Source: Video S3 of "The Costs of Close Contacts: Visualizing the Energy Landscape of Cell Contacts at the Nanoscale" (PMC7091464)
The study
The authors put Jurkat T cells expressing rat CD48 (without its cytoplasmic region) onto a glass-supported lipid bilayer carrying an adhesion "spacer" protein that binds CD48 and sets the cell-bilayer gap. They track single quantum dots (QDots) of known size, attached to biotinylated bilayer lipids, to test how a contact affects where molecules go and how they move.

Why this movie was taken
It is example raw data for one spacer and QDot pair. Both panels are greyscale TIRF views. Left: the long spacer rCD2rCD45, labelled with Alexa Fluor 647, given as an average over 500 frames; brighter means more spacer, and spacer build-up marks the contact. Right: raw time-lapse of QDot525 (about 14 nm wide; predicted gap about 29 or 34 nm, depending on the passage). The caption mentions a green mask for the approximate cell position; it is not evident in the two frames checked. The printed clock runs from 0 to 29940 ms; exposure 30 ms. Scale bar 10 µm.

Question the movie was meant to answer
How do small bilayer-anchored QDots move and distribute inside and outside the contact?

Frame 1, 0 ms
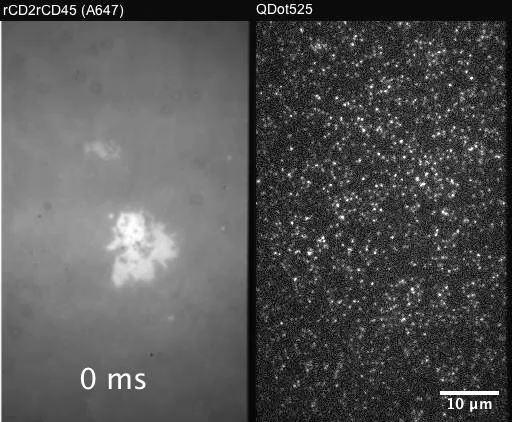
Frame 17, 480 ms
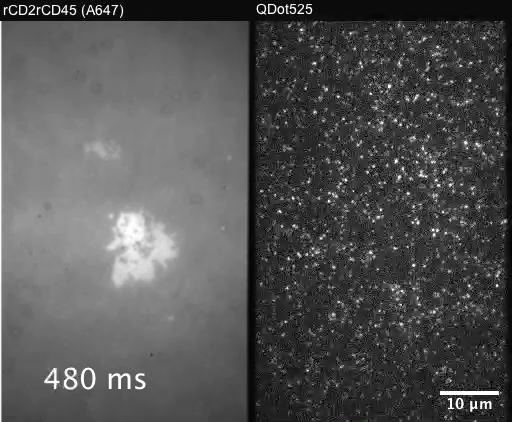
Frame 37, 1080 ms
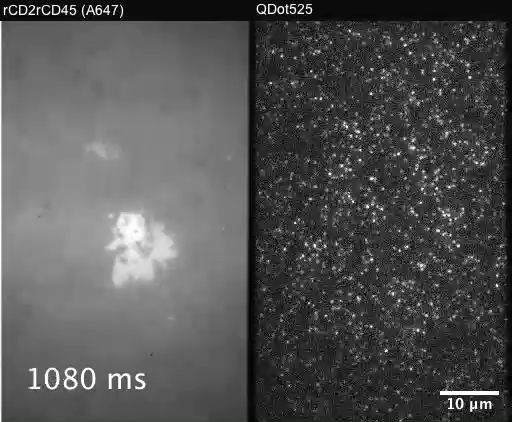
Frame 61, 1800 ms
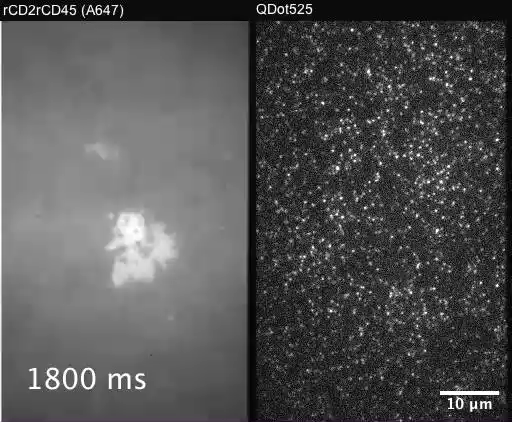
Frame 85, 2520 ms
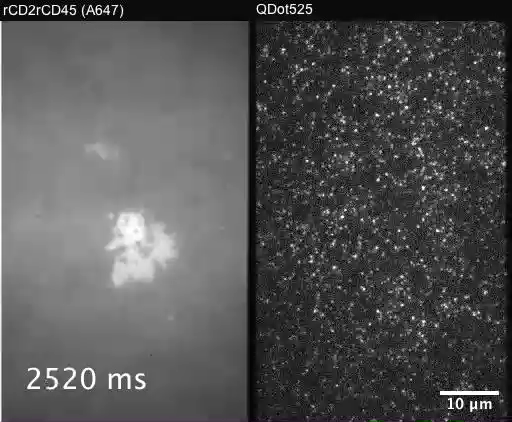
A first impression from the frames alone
The dot deficit looks too strong for sparse upright spacer posts to cause alone. Measured in my notes: the density of free QDots is about 58% of outside over the whole contact and about one-third in the spacer-rich lobes, while inside diffusion is about 0.2-0.3 against 0.5-0.6 µm²/s. At equilibrium these density ratios equal effective barriers of about 0.5 and 1.1 kT. My notes favoured crowding, using 600-700 bound CD2 per µm² from related Jurkat contacts. If a post has a radius of about 2 nm (assumed), it denies a 14 nm dot's centre about 250 nm². At 650 per µm² that blocks only about 16% of the area and leaves roughly 85% of the outside density. Reaching 58% or 33% would need roughly 2,000 or 4,000 posts per µm² in a dilute random-post estimate. Either spacer is much denser here, posts or dots are effectively wider, or another layer takes up room, such as the cell's own glycocalyx and surface proteins, membrane undulations or local gap narrowing. Spacer density was not measured in this movie, so this challenges a mechanism and does not establish one.

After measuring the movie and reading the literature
Dot shortage fits dense posts, unless receptors limit
In the one contact filmed, small free tracer dots are about half as common under the T cell as beside it; the paper's stated spacer density would let simple crowding explain this, but its receptor count per cell cannot supply that many bound spacers, so the cause is untested.

The decisive tests (spacer and receptor counts in the same contact, gap height, glycocalyx trimming) cannot be run on these files, so the mechanism remains untested. What can be checked is the shortage, and it is real in the one contact filmed with this pair. Free QDot525 density is 0.49 of the surround, and 0.40 in the spacer-rich lobes. None of 300 identical shapes placed elsewhere was as low, and artificial dots are found at least as easily inside. Linked tracks slow from 0.63 to 0.42 and 0.32 um2/s, although a cruder estimator showed no slowing. The one other long-spacer cell, with larger dots, shows a stronger deficit.

The reader argued that this is too much for sparse posts. The arithmetic is sound: at 650 thin posts per um2, 85% of dots should remain. But that density came from other contacts. The source states 5660 spacers per um2 in the bilayer and plots about 6,600-8,750 in contact zones for this pair. On that scale the mean excess is about 2,900 per um2 and excluded area predicts 0.48. Dots also fall as spacer brightens, though unevenly. The reader's refuting condition is met on the paper's numbers, and crowding is the authors' proposal.

The paper's numbers, however, conflict. The extra spacer would be about 286,000 molecules, against about 30,000 CD48 per cell. Receptor-limited binding allows at most about 304 per um2, leaving 93% of dots for thin posts. Wider posts (rat CD2 acts as a 5.3 nm disc) still fall short. Two results favour a cell-surface contribution: clefts with little extra spacer are at 0.58, below the dose curve, and a non-binding TCR is at about 75% in related contacts. Blur could affect the first. The density was measured on rCD2, not the long spacer, and the display offset is unknown.

Fig 1E plots no exclusion for this pair (about 1.25, six cells). This cell's first-frame ratio is 0.57-0.86 at thresholds 2-40, so it disagrees with the plotted mean. Why is untested; one cell cannot overturn six.

I put spacer-linked exclusion in this contact at about 75%, posts alone at about 45%, and a mainly cell-surface barrier at about 22%. Depletion of non-binding molecules in CD2/CD48 contacts is already known (PMC8633712). What is left is one contact's mobile-dot deficit and an unreconciled density-receptor budget.

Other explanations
(a) Another layer of the apposed membrane (glycocalyx, surface proteins, undulations, local narrowing) that co-varies with spacer. For: receptor budget; clefts at 0.58; a non-binding 1G4 TCR in related contacts with 600-700 bound CD2 per um2 is at about 75% of outside (read with the 25% correction), more than thin posts would give (inference). Against: dots still fall with spacer brightness; no gap or glycocalyx measurement. About 40%, possibly together with posts.
(b) Posts effectively wider. For: rat CD2 fits a hard disc of 5.3 nm on bilayers and CD45 is not disc-like. Against: a 5-6 nm radius still needs about 1,300-1,600 (contact) or 1,700-2,000 (lobes) extra posts per um2; at 304 per um2 it leaves 85-87%, and reaching 0.49 needs about 20 nm. Contributes, not sufficient if receptors limit.
(c) CD48 number per cell. A related mutant line averages about 53,000 with an order-of-magnitude spread in accumulation; 286,000 is about 5x that mean. Narrows the conflict, about 15% as the full answer.
(d) Missed detections or misregistration: rejected, under 3%.
(e) Kinetic lag or trapping: no steady recovery over 30 s, but 30 s is short and the paper reports trapping; about 5-10%.

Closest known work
Nearest: PMC8633712 (passages opened): rCD2 bilayers and Jurkat rCD48 T92A; 600-700 bound CD2 per um2, about 53,000 receptors, non-binding 1G4 TCR at 74-76% of outside. Same: a non-binding molecule is depleted in a CD2/CD48 contact. Differs: short CD2, small probe, outside densities of hundreds, mutant ligand.
PMC7091464 (source, opened): same system, density scale and crowding idea; differs in reporting no density deficit for this pair.
PMC7859345 (passages opened): 381-739 bound CD2 per um2 and a 25% free-ligand correction; no dots.
PMC6102267 (passages opened): rat CD2 hard-disc radius 5.3 nm on bilayers; no cells.
PMC8896763 (passages opened): review noting free-ligand exclusion in contacts must be corrected for.
PMC10036606 (one passage opened): mentions dot-layer holes of 0.5 um; no packing test.
PMC3150282, PMC8488633: search openings only.
Left as new: a mobile-dot deficit in one contact of a pair plotted as not excluded, and the mismatch between the paper's spacer scale and its receptor count.

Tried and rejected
Detection bias, brightness bias, mask choice, registration, noise peaks, random placement and time drift were tested and do not remove the deficit. A short-window displacement estimator showed no slowdown (0.39, 0.41, 0.44 um2/s); I prefer linking because simulated walkers checked it, but both are reported. A dose comparison with the QDot605 movie was dropped: its spacer brightness ratio (mean 3.4) is above the paper's zones and its implied excess would be even larger. Noise counting as the reason for Fig 1E was not upheld in this movie (first-frame ratio below 1 at every threshold). The match of 0.48 predicted to 0.49 measured is not proof: black level, post radius and FCS transfer are uncertain.

